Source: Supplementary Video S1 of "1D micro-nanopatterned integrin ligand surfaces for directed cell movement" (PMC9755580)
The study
The authors make 10 µm wide adhesive lines carrying gold nanoparticles spaced 50, 80 or 100 nm apart. The particles bear an RGD peptide that binds integrins, and the glass between them is coated with PEG to prevent adhesion. They ask how ligand spacing affects fibroblasts confined to a line.

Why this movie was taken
It is one of three example movies, one per spacing. By file order this should be 50 nm, but no label in the frames confirms it. The cell is a rat embryonic fibroblast (REF52 stably expressing YFP-paxillin; YFP is not shown here), seeded 2 h before imaging in 1% serum. Left: polarised light, showing the cell outline. Right: the nucleus labelled with SiR-DNA (far red, Cy5 channel), same field. Live imaging, 10x objective, one frame every 5 min; printed clock (h:min) 00:00 to 06:25. Scale bar 50 µm.

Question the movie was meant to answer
How do the shape of the cell, its two ends and the position of its nucleus behave over time on the line?

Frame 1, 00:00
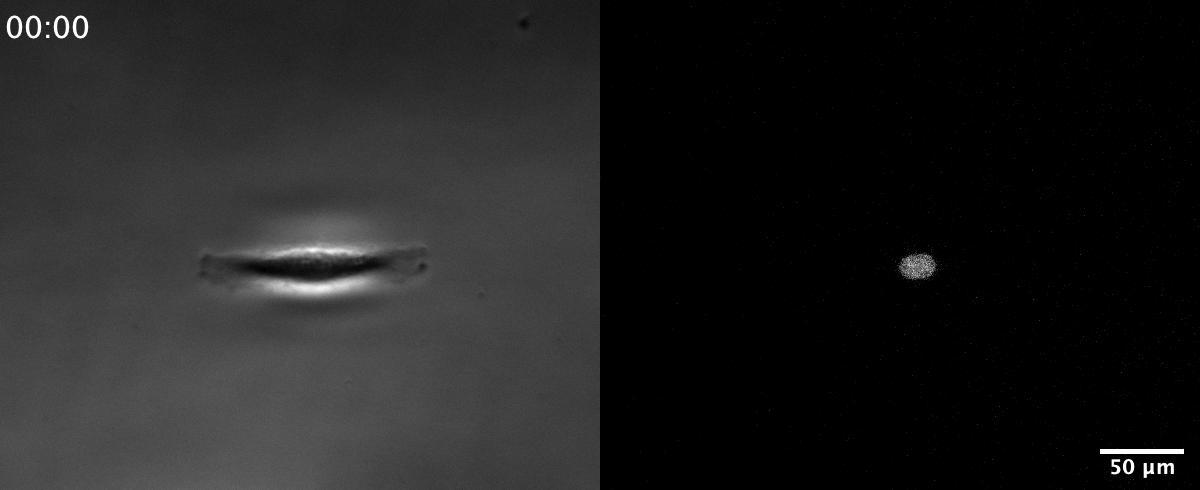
A single fibroblast is gripping a line of RGD-bearing gold particles through its integrins. Bound integrins normally cluster, recruit adaptors such as paxillin and couple to actin. Actin polymerisation then pushes each end outward, while myosin II contracts the stress fibres between the adhesions. Because PEG blocks attachment beside the 10 µm line, the cell can only extend or retract along one axis. It migrates when one end outcompetes the other, and the nucleus is carried along by the forces acting on it. Ligand spacing sets how easily integrins cluster, and in other work clustering fails above roughly 60–70 nm, so the experiment asks how firmly each end can hold.

At the start the cell has already spread into a spindle about 135–140 µm long, so its adhesions are bearing tension. Both ends flatten into thin, blunt, slightly flared tips, probably small lamellipodia, and neither is clearly dominant. The thick body, with its strong optical halo, bulges around the nucleus. SiR-DNA shows one intact, slightly elongated nucleus, about 22 by 16 µm, lying almost midway between the tips. This symmetry suggests balanced pulling and no established front or rear, though one frame cannot show whether either tip is moving.

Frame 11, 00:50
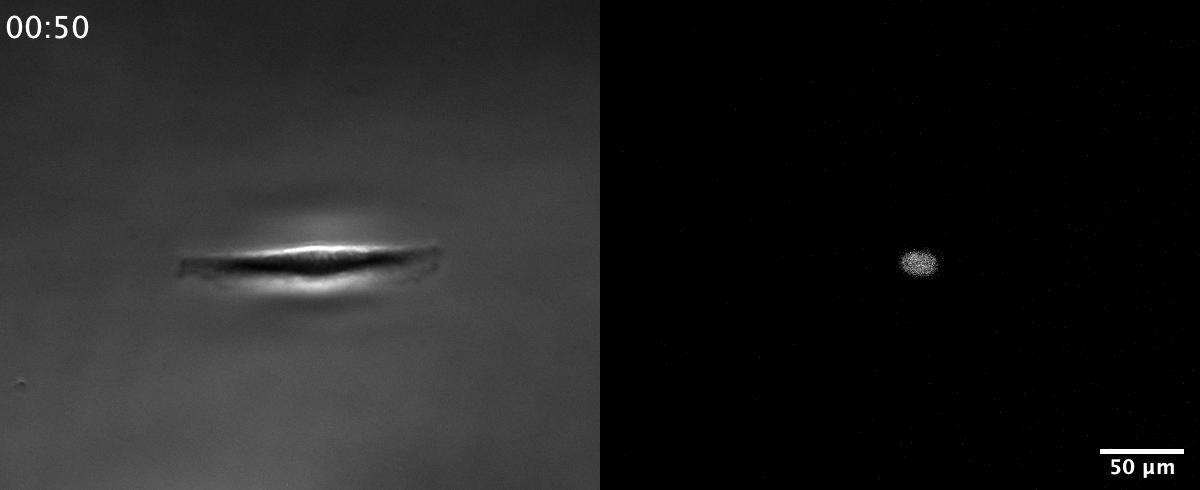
The fibroblast is still spreading along its line rather than migrating: both ends advance while the nucleus stays put. Cell length rises from about 137 to 158 µm. The left end gains roughly 12 µm, mostly in the first 25 minutes, and the right end about 8 µm, more gradually. Neither end loses ground overall, so new adhesions are probably forming under each tip fast enough to hold against myosin contraction while actin polymerisation pushes the edge forward. Both tips remain thin, with faint lamella-like sheets behind them.

The thick body slims and tapers further into the arms, which suggests cytoplasm is being redistributed into the extensions as the cell stretches; flattening would also contribute. SiR-DNA shows the nucleus displaced by only 1–2 µm and unchanged in shape, consistent with near-balanced pulling from the two sides. The left arm is now slightly longer, but with both ends protruding, this is not yet polarity.

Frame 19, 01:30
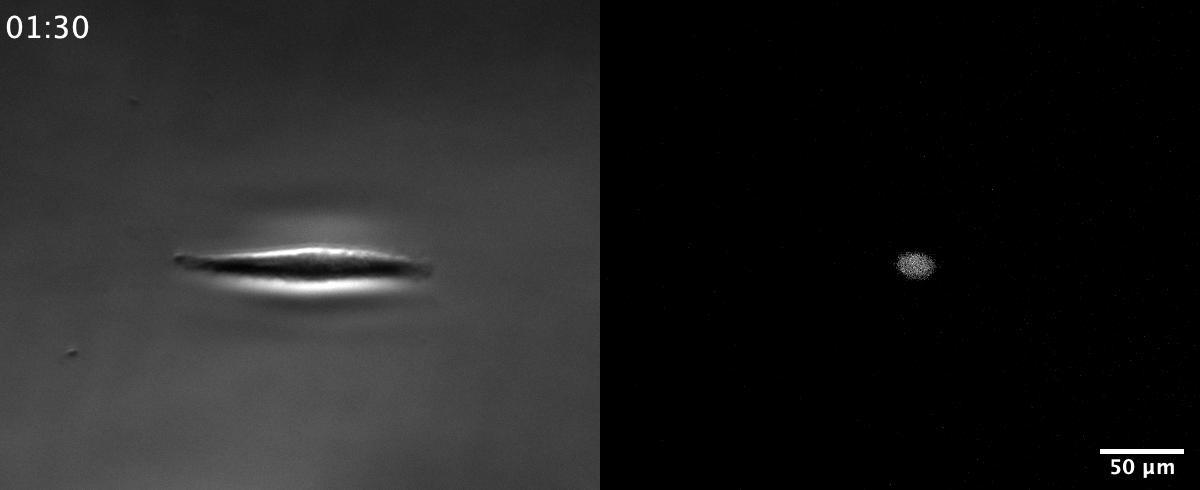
The fibroblast has stopped lengthening and is now rearranging its grip at both ends. Until 01:05 both tips hold almost still. Between 01:05 and 01:10 the right end loses its extended upper edge, leaving a faint, ragged sheet that shrinks to a compact tip by 01:30, about 6 µm back. Adhesions along that edge probably disassembled or failed under myosin tension while others nearby held, since the end did not snap back. Over the same steps the left end narrows from a blunt edge to a pointed tip and gains only 2–4 µm.

The cell's long axis also swings slightly, as if each tip shifted its hold across the width of the line. Length settles near 154 µm, consistent with contraction now matching protrusion. The body looks fuller toward the right, perhaps from cytoplasm drawn back, though a focus change could contribute. The nucleus shifts only about 2 µm left and keeps its shape, so this slight left bias is not yet migration.

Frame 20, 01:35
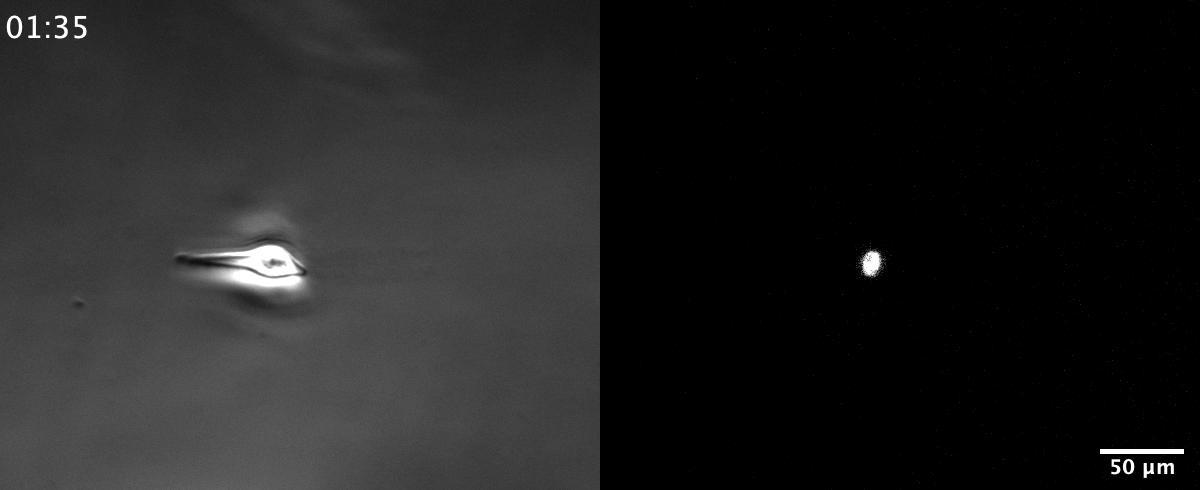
The fibroblast is probably entering mitosis: it lets go of its line at the right end and begins to round up. Between 01:30 and 01:35 the right tip recoils about 75 µm while the left tip stays anchored, halving cell length from about 154 to 79 µm. At 15 µm/min or more this is elastic recoil, probably of tensed stress fibres and cortex after the right-hand adhesions release together. In other cells, CDK1–cyclin B1 drives kindlin degradation and focal-adhesion disassembly at mitotic entry (PMC9106588), which could also have loosened that edge since 01:10. Adhesions are not shown here, so simple grip failure remains possible.

The body bunches into a thick bulb. The nucleus is carried about 26 µm left and changes in one step: its outline shrinks from about 22 by 15 to 16 by 11 µm, SiR-DNA brightens at least twofold, and its long axis now lies across the line. Chromatin condensation explains this better than lost stretch. In another cell of this study whose tail snapped back during migration, the nucleus broadened slightly and kept its long axis along the line. The thin left arm gives a front-rear shape, but the left end has not advanced.

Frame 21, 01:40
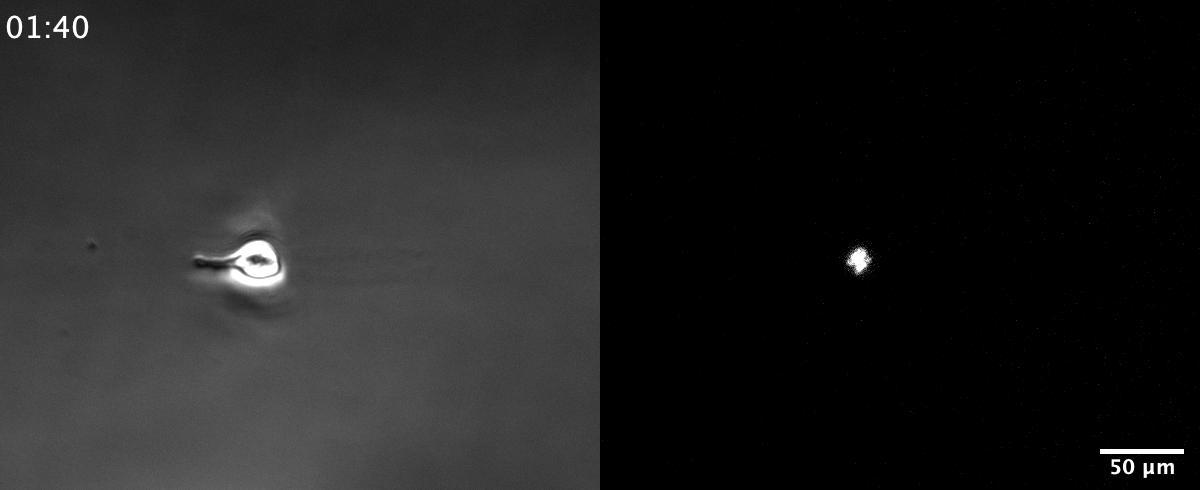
The fibroblast keeps rounding up, now drawing in from both sides as expected of a cell in early mitosis. The left tip, which held through the first recoil, slips inward by about 11 µm, and the right end follows through by a further 13–15 µm, shortening the cell from about 79 to 54 µm. The right side loses its small point and becomes smoothly round, while the left arm shortens to a blunt stalk, probably still attached. A faint trace on the vacated line, reaching roughly to the old right tip, is probably retraction fibres. With both ends withdrawing, the lopsided shape is not directed migration.

The nucleus moves about 8 µm left with the body and loses its smooth oval outline. SiR-DNA now marks a compact, uniformly bright mass about 15 µm across with lobes sticking out on several sides. Condensed chromosomes that have not yet aligned, as in prometaphase, would look like this. A wrinkled but intact nucleus is the alternative, though it would not readily explain the continued high brightness. The spindle and nuclear envelope are not labelled.

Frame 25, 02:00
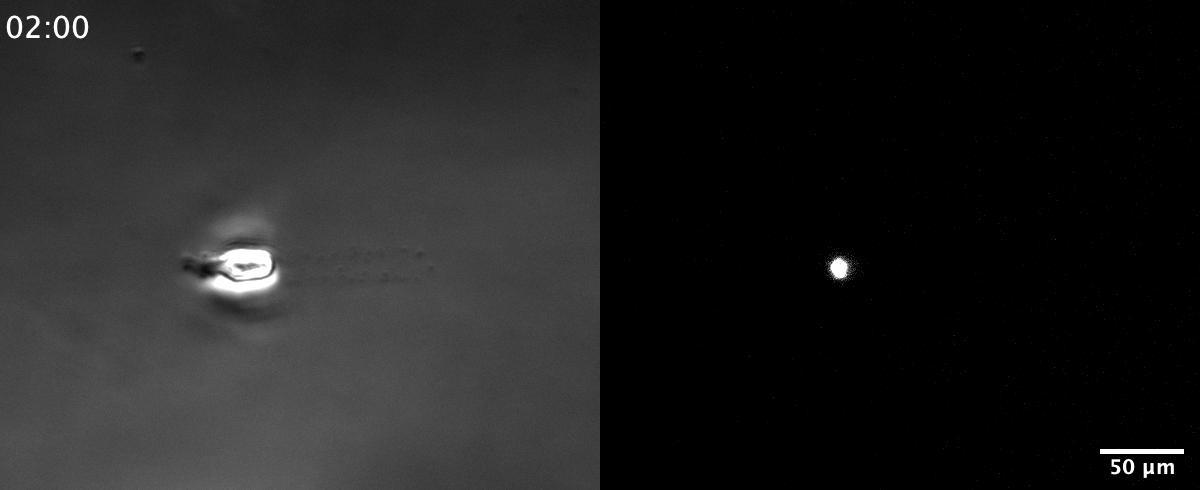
The fibroblast passes through mitosis and by 02:00 is starting to leave it. SiR-DNA shows the lobed chromatin of 01:40 gather into a bar by 01:45, and by 01:50–01:55 into a smooth plate about 16 by 10 µm lying across the line. That is what a metaphase plate looks like edge-on, so the unlabelled spindle probably lies along the line. Meanwhile the cell body becomes spherical and the left stalk shortens, bringing total length to about 45 µm. Two beaded rows persist on the vacated line out to the old right tip. They are probably retraction fibres, which in other mitotic cells keep their ends anchored (PMC10165398) and are thought to help orient the spindle (PMC7614879).

At 02:00 the round body elongates along the line, the left end re-extends about 14 µm, and the plate is replaced by one compact mass about 13 by 11 µm, about 9 µm further left. This timing and shape suggest anaphase onset, but no sister mass is visible on the other side of the cell. Only a faint haze trails there, far dimmer than the main mass. A sister out of focus is possible, so segregation remains unproven.

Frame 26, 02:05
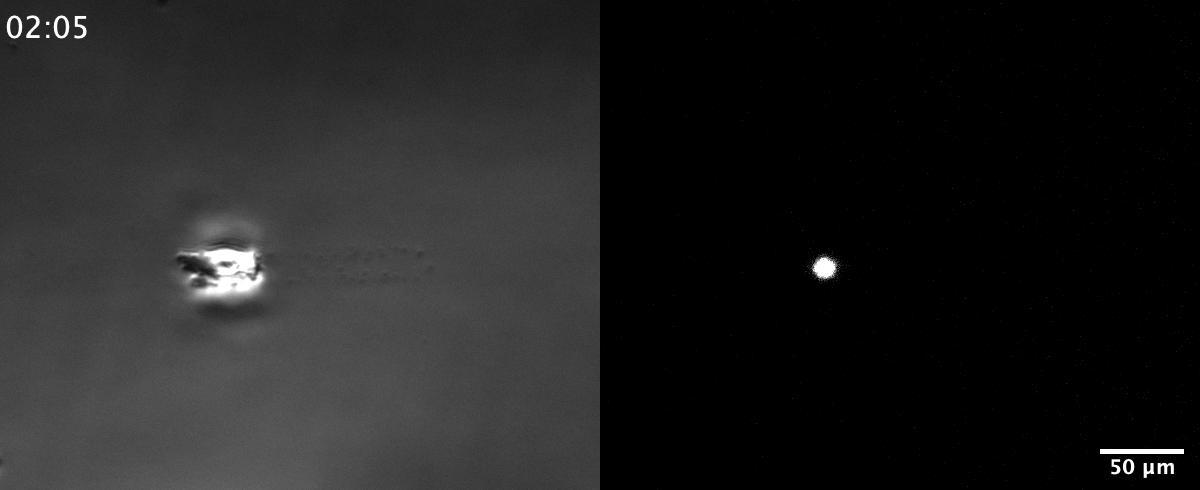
The fibroblast is leaving mitosis without any visible separation of its chromatin, and it starts to re-spread, first at the left. The narrow left stalk broadens into a thin, lobed, dark-edged sheet, roughly twice as wide, and its tip gains about 4 µm. New integrin adhesions are probably forming under it. The blunt right end withdraws about 7–9 µm and turns from smooth to ragged and lobed, leaving the cell about 53 µm long. In other cells, the stiff mitotic cortex softens at the poles during mitotic exit, letting the ends re-spread (PMC8490981). Cortical softening could explain the roughening of both ends here, although actin is not shown.

SiR-DNA shows one smooth, round mass about 14 µm across, slightly larger than at 02:00 and carried about 9 µm left with the body. No sister mass or cleavage furrow appears. The plate of the preceding minutes makes failed segregation more likely than an interphase nucleus that was merely squeezed, while overlapping sister masses remain possible. The leftward shift of body and chromatin follows the end that re-attached first and need not mean migration.

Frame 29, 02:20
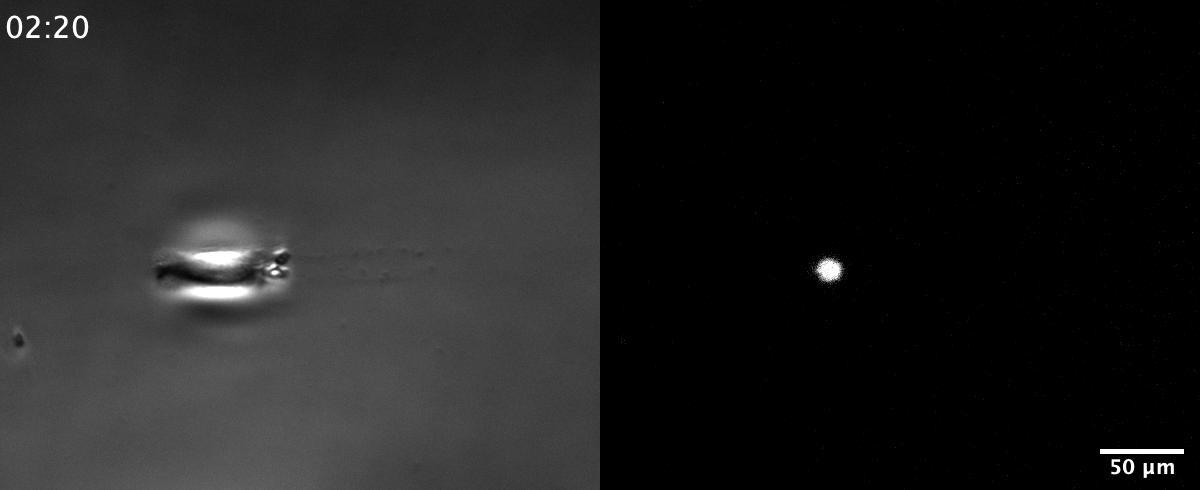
The fibroblast is now re-spreading from both ends, so the leftward displacement at 02:05 was brief and not the start of migration. Cell length rises from about 52 to 80 µm, slowly until 02:10 and then at roughly 10–14 µm per 5 min. The left end gains about 13 µm and the right about 16 µm, back over the track it had vacated. Ligand left on the line, or retraction fibres still attached to it, probably lets integrins re-engage there. The right end opens into a lobed fan and then two round, refractile knobs that look like blebs, as expected if pressure is pushing out a weakened cortex after mitosis. The left sheet draws into a narrow dark point and the body lengthens.

The nucleus moves only about 3 µm right, ending near mid-cell, and its SiR-DNA outline becomes slightly broader and softer, consistent with chromatin decondensing. The waist beside the right fan at 02:15 could be a weak or misplaced furrow, but it encloses no separate chromatin and fills in again. One cell with one nucleus therefore argues against completed division; overlapping sister nuclei are not excluded.

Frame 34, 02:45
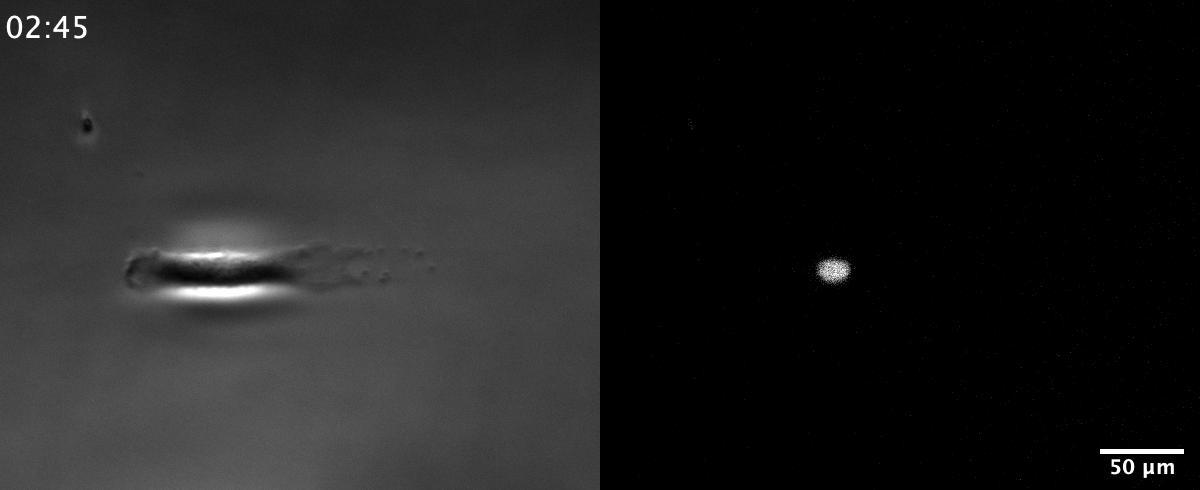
The fibroblast keeps re-spreading in both directions and is switching from lumpy, rounded ends to flat, sheet-like ones. The left tip gains about 18 µm, slowing after the first 5–10 minutes, and becomes a thin sheet with a curved rim, probably a lamellipodium. The right end barely advances until 02:35 while its refractile lobes flatten away, consistent with blebs giving way to actin-driven protrusion. A thin sheet then shoots out about 20 µm by 02:40 and reaches roughly 40 µm beyond the 02:20 tip by 02:45. Its two edges run along the beaded rows, taking in the nearest beads as they pass. In other cells, retraction fibres guide re-spreading after mitosis back into the old footprint (PMC7614879), and that may be happening here, although the RGD line alone could also steer it.

The nucleus shifts only about 3 µm but widens from about 15 to 18 µm along the line as SiR-DNA dims per unit area, while its total signal hardly changes. Chromatin decondensing in a re-forming nucleus, together with flattening as the cell spreads, explains this. It remains single, which makes overlapping sister nuclei less likely and mitotic exit without segregation more so.

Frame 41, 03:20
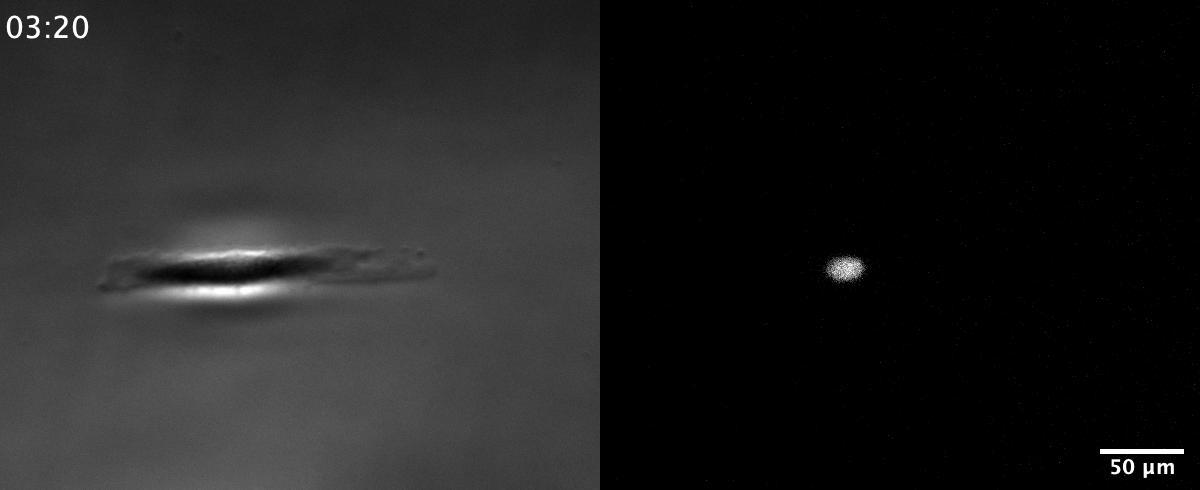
The fibroblast is re-spreading past its original length, with its two ends following different rhythms. The left end advances steadily, about 15 µm in 35 minutes, and narrows from a rounded sheet to a pointed tip on one side of the line. On the right, a strand along one edge reaches the last bead cluster of its row by 02:50, then barely moves until about 03:10. It then surges about 12 µm per 5 min, trailed by thin sheet, and by 03:20 reaches just past the farthest beads. Along the opposite edge the sheet lags, and beads there still lie ahead of it. The cell is now about 200 µm long and slimmer.

The nucleus drifts steadily right by about 7 µm relative to the fixed beads. Because this begins during the right tip's stall, that strand was probably already anchored and under tension. SiR-DNA still shows one smooth nucleus, about 21 by 13 µm, close to its pre-mitotic size, as expected once chromatin has decondensed and the cell has flattened. Both ends still protrude, so the nuclear drift does not establish polarity.

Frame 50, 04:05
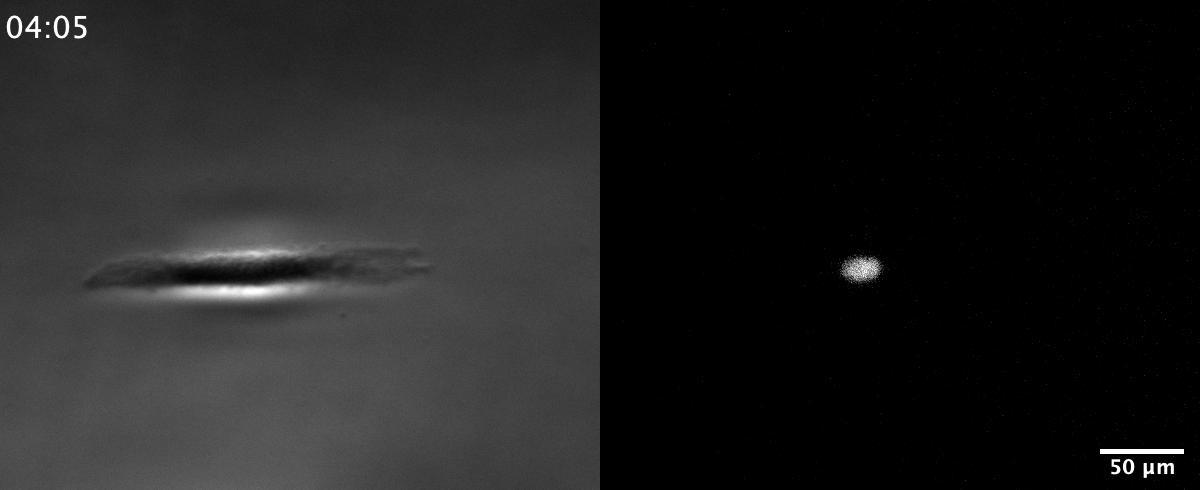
The fibroblast has nearly finished spreading, and its nucleus and body are being re-centred between two anchored ends. Total length changes little, from about 202 to 206 µm. The left tip gains about 8 µm, mostly between 03:40 and 03:50, then tapers and holds. The leading strand on the right stays put until 04:00, then loses about 4 µm by 04:05, while the lagging edge beside it catches up and covers the last beads. The right end is now ragged and forked.

The nucleus meanwhile drifts about 9 µm right, and the thick body shifts with it. It was about 89 µm from the left tip and 114 µm from the right; now it is roughly midway. Because it moves opposite to the only advancing tip, it is not following a leading edge. Actomyosin tension, or microtubule-based positioning, probably balances it between the two arms. SiR-DNA shows it smooth and only slightly longer.

The fork probably reflects adhesions turning over unevenly across the width of the line: one strand gives way as its neighbour advances. The focus shift at 04:05 could exaggerate the raggedness.

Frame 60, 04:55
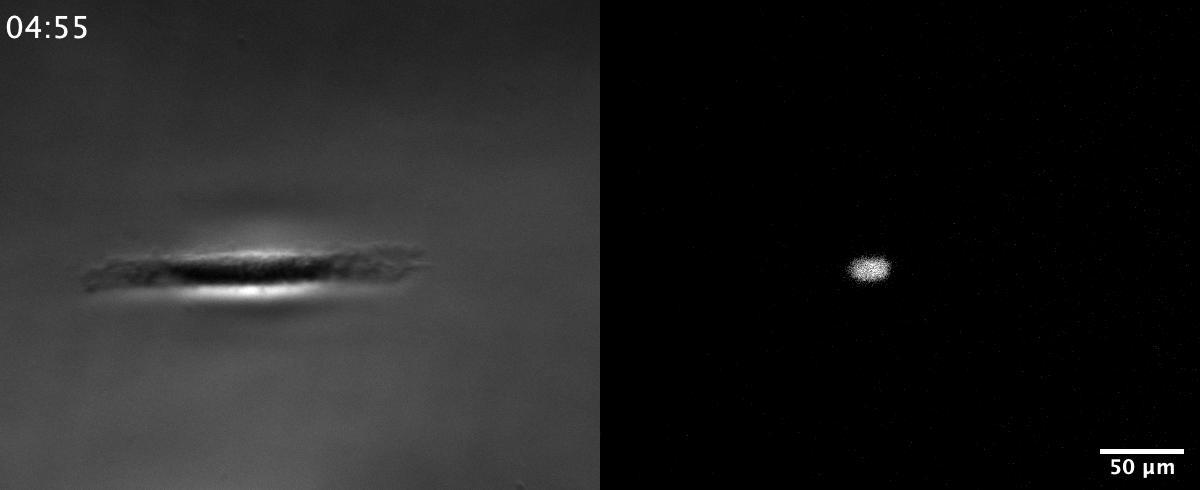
The fibroblast has reached a steady length, with both ends remodelling their edges while the nucleus keeps drifting right. Cell length stays near 205 µm. The left tip loses about 5 µm by 04:20 and regains it by 04:40, and the right tip wavers by only a few micrometres. Protrusion and adhesion turnover therefore probably balance myosin contraction at each end.

The right tip passes from a frayed fork to an edge strand by 04:15–04:20, closes into a smooth, tapered sheet at 04:30, then frays again. No retraction follows, so fraying by itself does not mean the end is losing its grip; it may simply reflect local lamellipodial turnover.

The nucleus moves about 5 µm right, more slowly than before, leaving it roughly 111 µm from the left tip and 94 µm from the right. It has passed the midpoint, so simple centring no longer explains the drift. A slight imbalance in actomyosin pull is plausible. SiR-DNA shows its shape unchanged, and with neither tip advancing, this is not migration.

